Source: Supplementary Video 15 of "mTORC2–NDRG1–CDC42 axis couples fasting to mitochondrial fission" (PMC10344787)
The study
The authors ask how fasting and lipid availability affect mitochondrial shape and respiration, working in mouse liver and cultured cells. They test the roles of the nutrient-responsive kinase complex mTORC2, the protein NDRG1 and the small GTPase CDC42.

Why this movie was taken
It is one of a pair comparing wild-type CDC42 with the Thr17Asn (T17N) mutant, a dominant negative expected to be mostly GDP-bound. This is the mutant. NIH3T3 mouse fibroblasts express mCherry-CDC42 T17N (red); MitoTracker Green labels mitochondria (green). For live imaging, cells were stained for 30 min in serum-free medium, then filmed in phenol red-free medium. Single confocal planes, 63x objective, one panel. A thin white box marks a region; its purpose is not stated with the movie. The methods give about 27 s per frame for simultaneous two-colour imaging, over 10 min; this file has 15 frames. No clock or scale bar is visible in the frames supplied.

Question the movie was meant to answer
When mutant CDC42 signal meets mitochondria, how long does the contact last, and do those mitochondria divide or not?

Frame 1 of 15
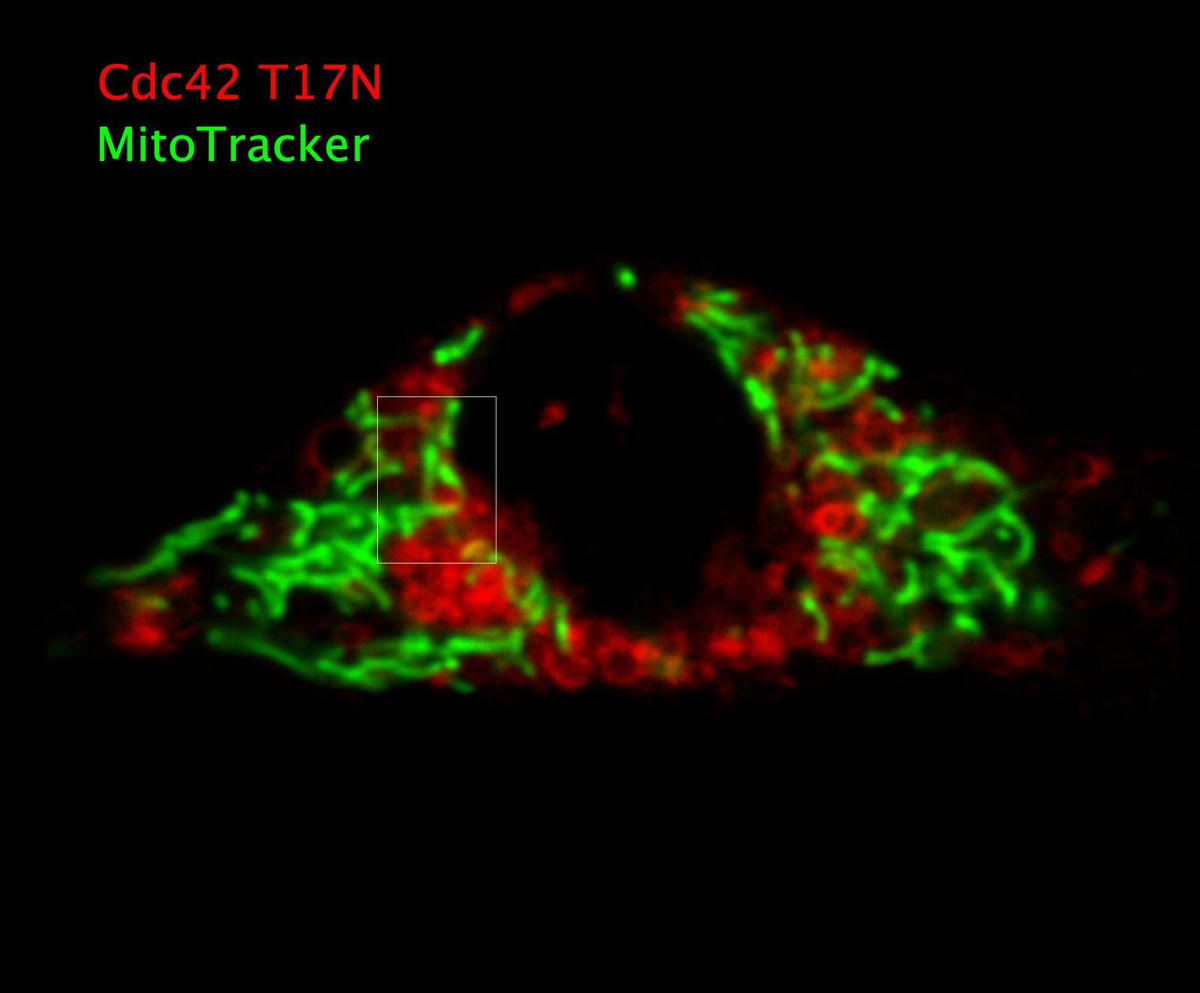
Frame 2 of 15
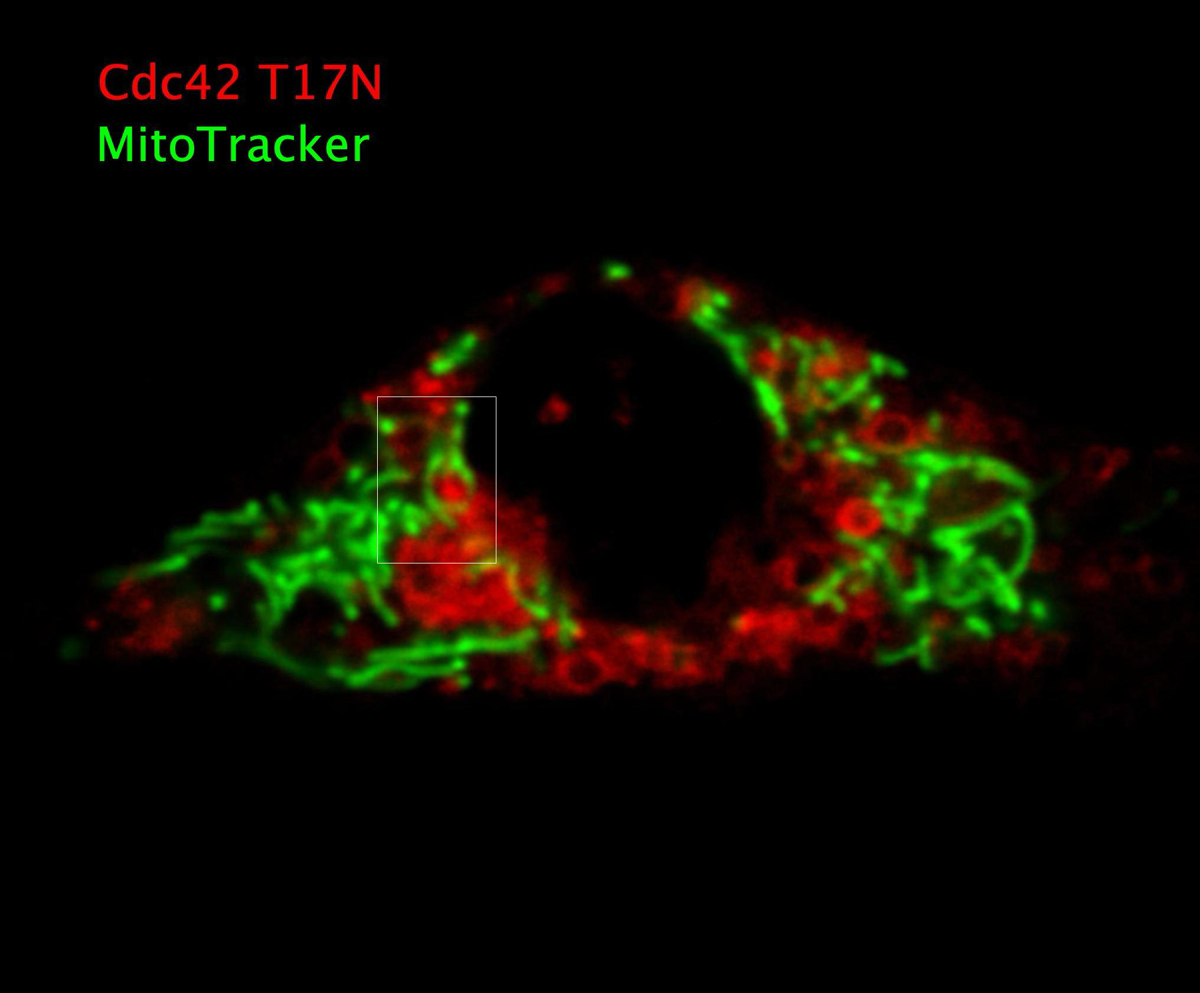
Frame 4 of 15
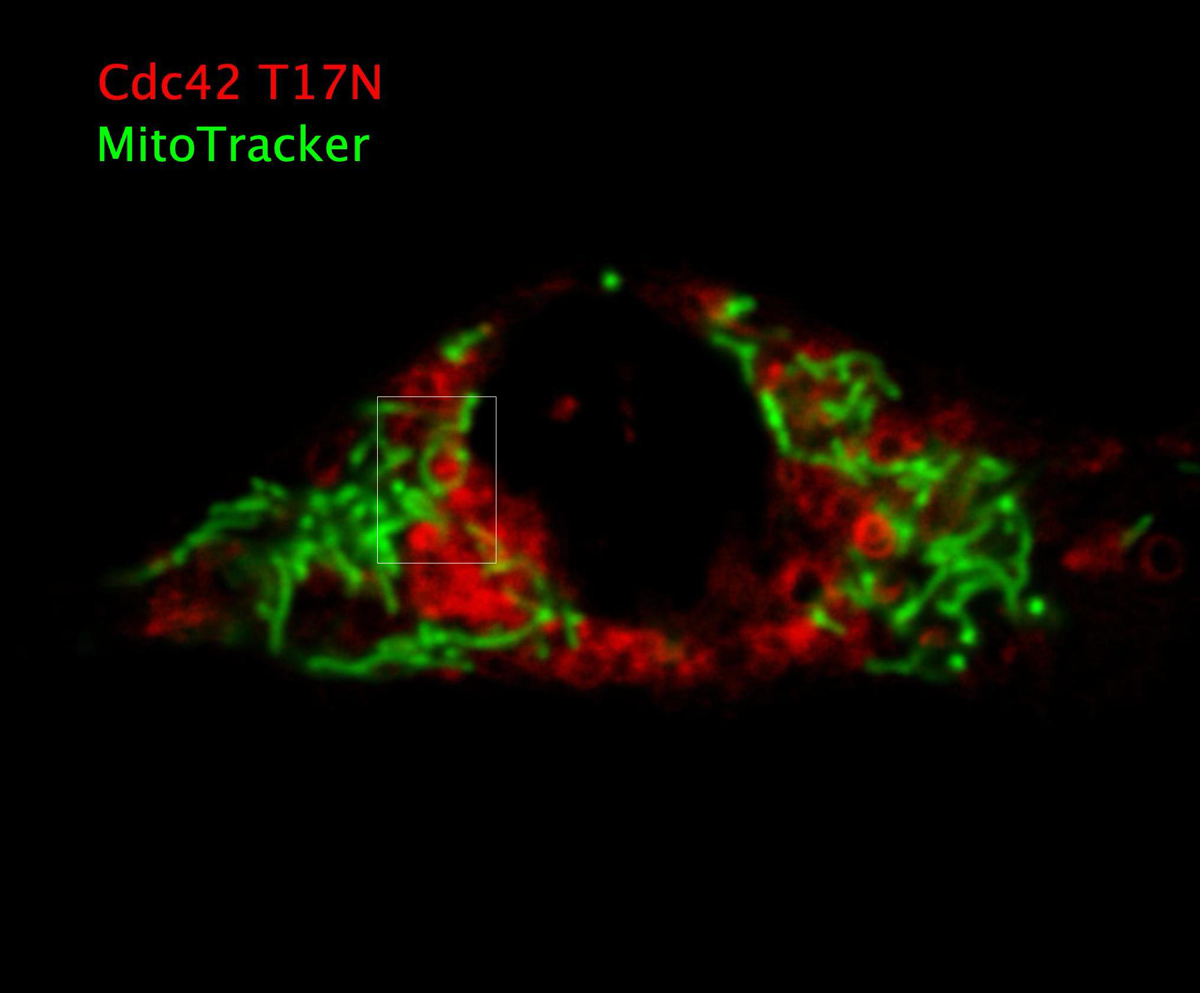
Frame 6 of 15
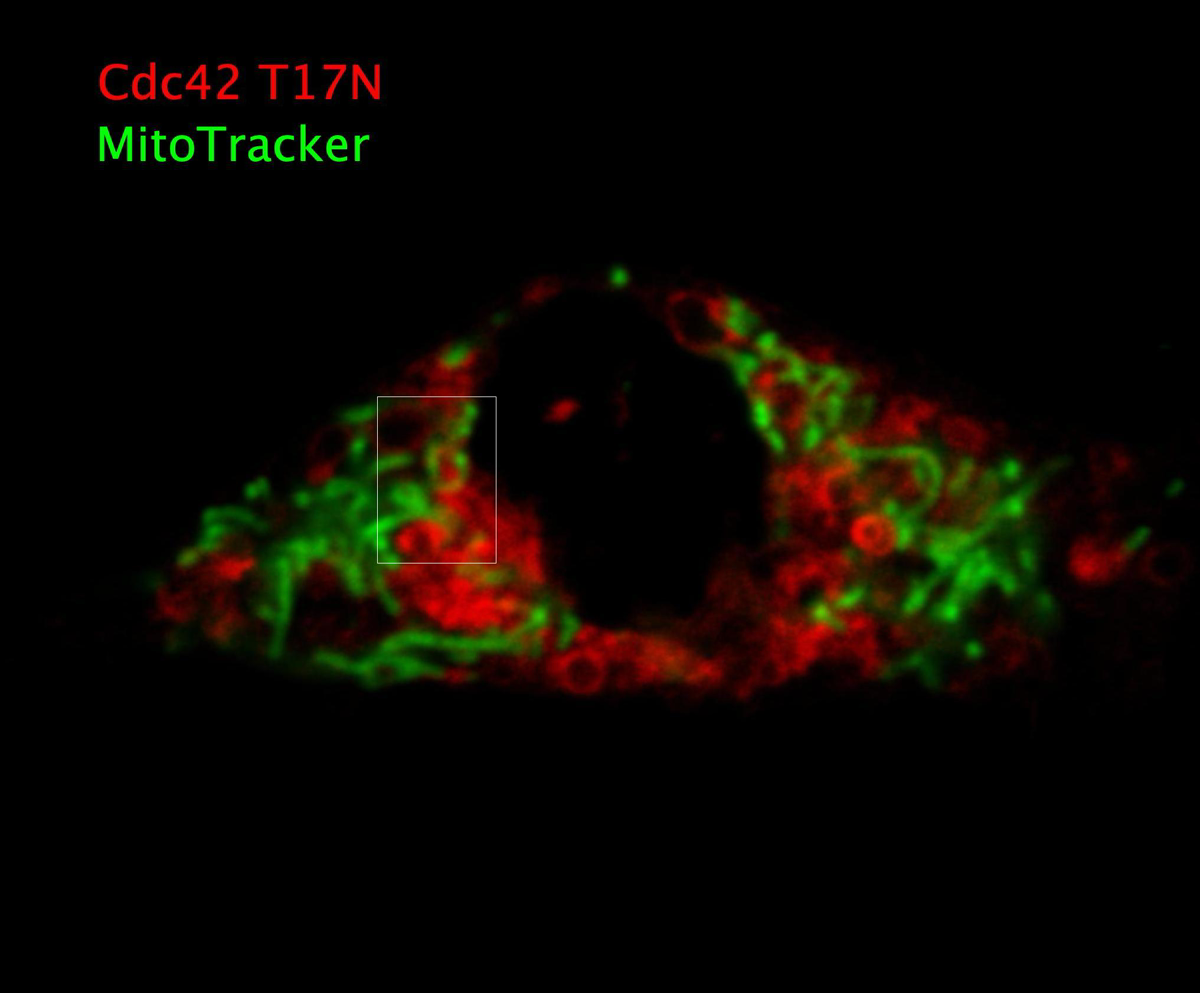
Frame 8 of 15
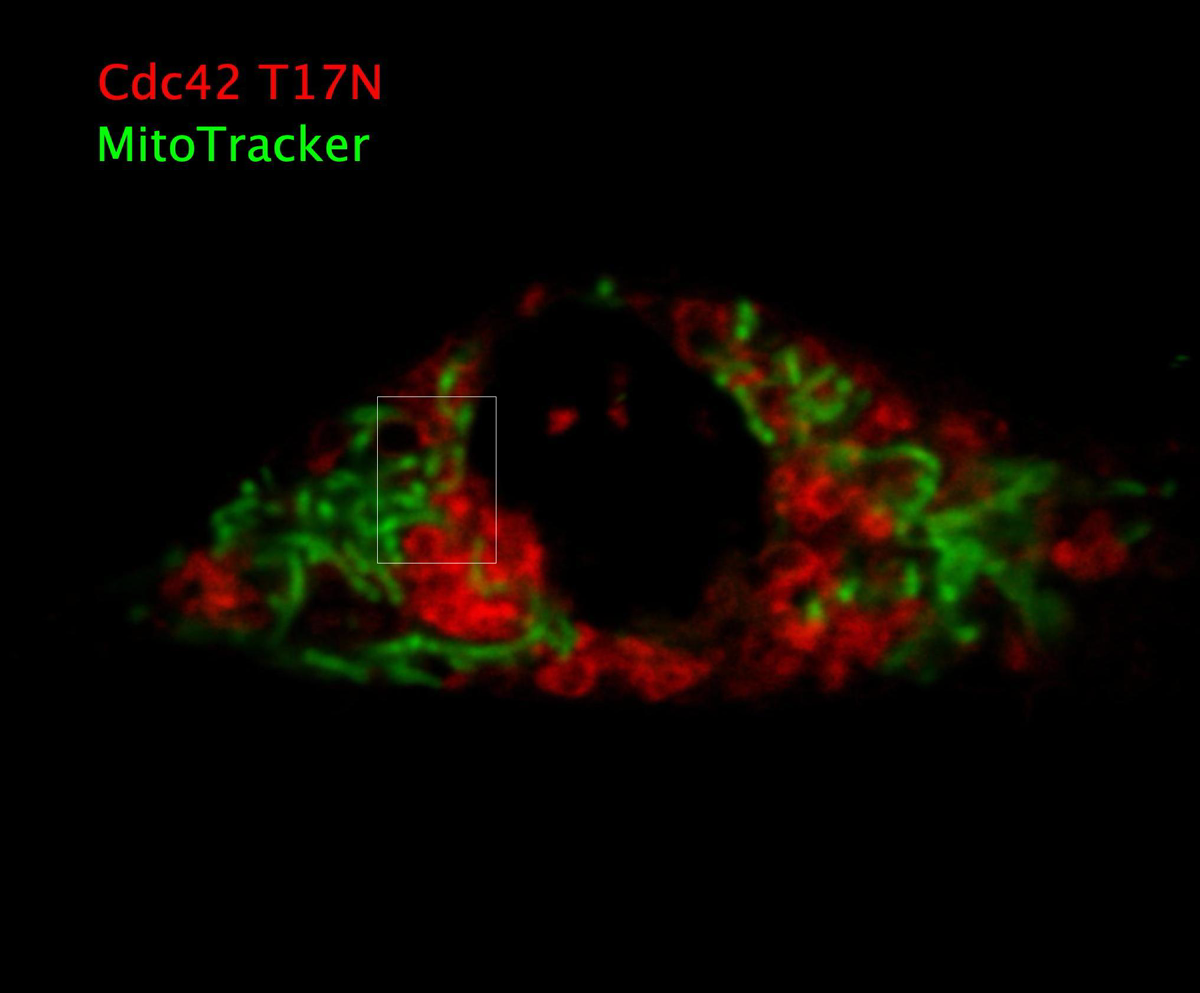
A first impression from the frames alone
A third contact, not scored in the notes, may last the whole movie while the mitochondrion changes between rod and beads without a lasting cut. Seen: a hollow T17N-bordered compartment with a short mitochondrion beside or beneath it appears in nearly every frame (clear in 1, 4, 5 and 10-15; reduced to spots around 8). The mitochondrion is a rod in frame 10, a chain of beads in 11-12, and a continuous curved or V-shaped rod again in 13-15. Inference: if this is one pair, the contact lasts about 6.3 min, longer than either boxed contact, and includes a reversible constriction-like episode. Known: mitochondria can constrict or pearl without dividing, and scission needs DRP1. A possible reading is that T17N permits contact and constriction but not the final cut. Tilting through the plane could also produce the beads, and identity is least secure in frames 6-9.

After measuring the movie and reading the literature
Apparent reversible beading beside a vacuole is unspecific
In one cell a mitochondrion stays next to one hollow compartment for about six minutes, but the "beads" that seem to pinch and rejoin are more likely two neighbouring mitochondria, or one moving through the optical plane, and similar changes occur in cells without mutant CDC42.

The tests that would settle this, z-stacks, a membrane or matrix-mixing marker, DRP1 and more T17N cells, cannot be run on these files. What follows concerns one event in one cell.

The persistence is real. A dark lumen outlined by mutant CDC42 is followed through all 15 frames, with a mitochondrion, L, close by throughout. At 27 s per frame that is about 378 s. It falls within the paper's own data: seven futile T17N contacts, two reaching 540 s. Whether it means attachment is undecided. Four of 8 tracked lumens in this cell, and 4 of 13 in the wild-type movie, never leave 18 pixels of mitochondria, yet this lumen is the closest of the eight.

The shape change is also real. The dip between the two green parts runs 0.92, 0.86, 0.66, 0.57, 0.84, 0.84 in frames 10-15. Frame 13 is the deepest gap, not a rejoined rod. The same measure on the published wild-type division falls to 0.20, so nothing here resembles a completed cut.

Earlier frames weaken the reading of a single mitochondrion. In frames 3-9 two bright bodies are resolved (0.27-0.60), and the share of signal in L changes when they meet. I favour two neighbours touching, overlapping or briefly fusing, at about 60%. Three results count against this: the parts look joined in frame 2 (0.84), their gap never reaches the depth of the known cut, and the summed signal declines as it would if a tubule left the plane. A single tubule changing plane (22%) and true constriction (15%) remain open.

A special role for T17N has no support. Dip-and-recover sites occur at 7 of 39 joined sites here, 3 of 27 with wild-type CDC42, 11 of 50 with NDRG1 S336A and 9 of 73 in siControl cells with no CDC42 construct. The movies differ in scale, so this shows the dip is not specific; it does not compare rates. Red signal at L is above the cell's typical mitochondrial level in frames 1 and 6 but ordinary in frames 10 and 12, during the episode. I therefore withdraw my earlier use of red depletion as strong counter-evidence; there is simply no enrichment.

Reversible constriction (PMC5472732) and joining-then-parting (PMC3359327) are both published. Left as new is one unscored pair in one cell. ED Fig. 9 enlarges only the boxed region and Fig. 6 concerns NDRG1. The finding is ordinary.

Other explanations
1. One bent or tilted tubule changing plane, about 22%. For: frame-2 continuity, falling summed signal, single denoised planes. Against: two bright bodies moving together over frames 3-6.
2. One mitochondrion truly constricting and recovering, about 15%. For: frames 10-15 alone, and frame 2. Against: two unequal bodies, not periodic beads; no membrane marker.
3. T17N holds the contact, permits constriction and blocks the cut, about 3% (within rival 2). Against: dips without a CDC42 construct in siControl, 9 of 73 sites; no red enrichment at L in frames 10-14. For: red at L in frames 1 and 6 (0.71, 0.61) is above the cell's median for mitochondria in red-rich areas (0.51, 0.37), so early overlap is somewhat high.
4. Contact persists only through crowding: undecided. For: 65% of dark lumens and 65% of random non-green points lie within 18 px of bright green; 4 of 8 tracked lumens never leave 18 px. Against: the target is the closest of the 8 (median 5 px; others 11-43) and the longest tracked, so a real association is not excluded.
5. Phototoxic beading: green falls to 0.38, but PMC11853634 did not see pearls with MitoTracker Green; weak.

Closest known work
Nearest: PMC10344787 (source, opened) for the long futile T17N contact, and PMC5472732 (passages opened) for reversible constriction: spontaneous repetitive beads-on-a-string in neurons, also 293T, HeLa and HepG2, enhanced by DRP1 inhibition; no CDC42.
PMC3359327 (passages opened): fusion-then-fission and fission-then-fusion in HeLa and mouse embryonic fibroblasts at 15-20 s; closest to two mitochondria joining and parting; no CDC42.
PMC13627768 (passages opened): criteria for pearling (periodic swellings, continuous contour), not met here.
PMC11853634 (passages opened): reversible light-induced pearls in fission-restricted fibroblasts with red dyes, not MitoTracker Green.
PMC7985376 (passages opened): mitochondria-lysosome contacts averaging 88 s, prolonged when untethering fails; the vacuole here is unidentified.
PMC8429648 (search listing only).
Left as new: only that one further pair in this cell, outside the published inset, shows a long contact with a dip and recovery.

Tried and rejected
A check gave no output; rerun as a check. A check was discarded: implausibly many tracks, probably from the drawn box, and it missed the target; a check masked the box and a check merged overlapping tracks into distinct sites.
Withdrawn from my first version: red depletion at L as evidence of absence of T17N. In frames 10-14 the target (0.28-0.35) is close to other mitochondria in red-rich areas (medians 0.34-0.36 in frames 10 and 12), so it looks like ordinary exclusion, and in frames 1 and 6 it is above the median. Also withdrawn: that R clearly came from elsewhere, since frame 2 gives 0.84.
Green leakage into red is only about 1-6 units (its comparison value was undefined). In a check the wild-type series is comparable only for frames 1-4, because from frame 5 the listed neighbour is another mitochondrion. Clipped black background gave a zero noise figure, not used.

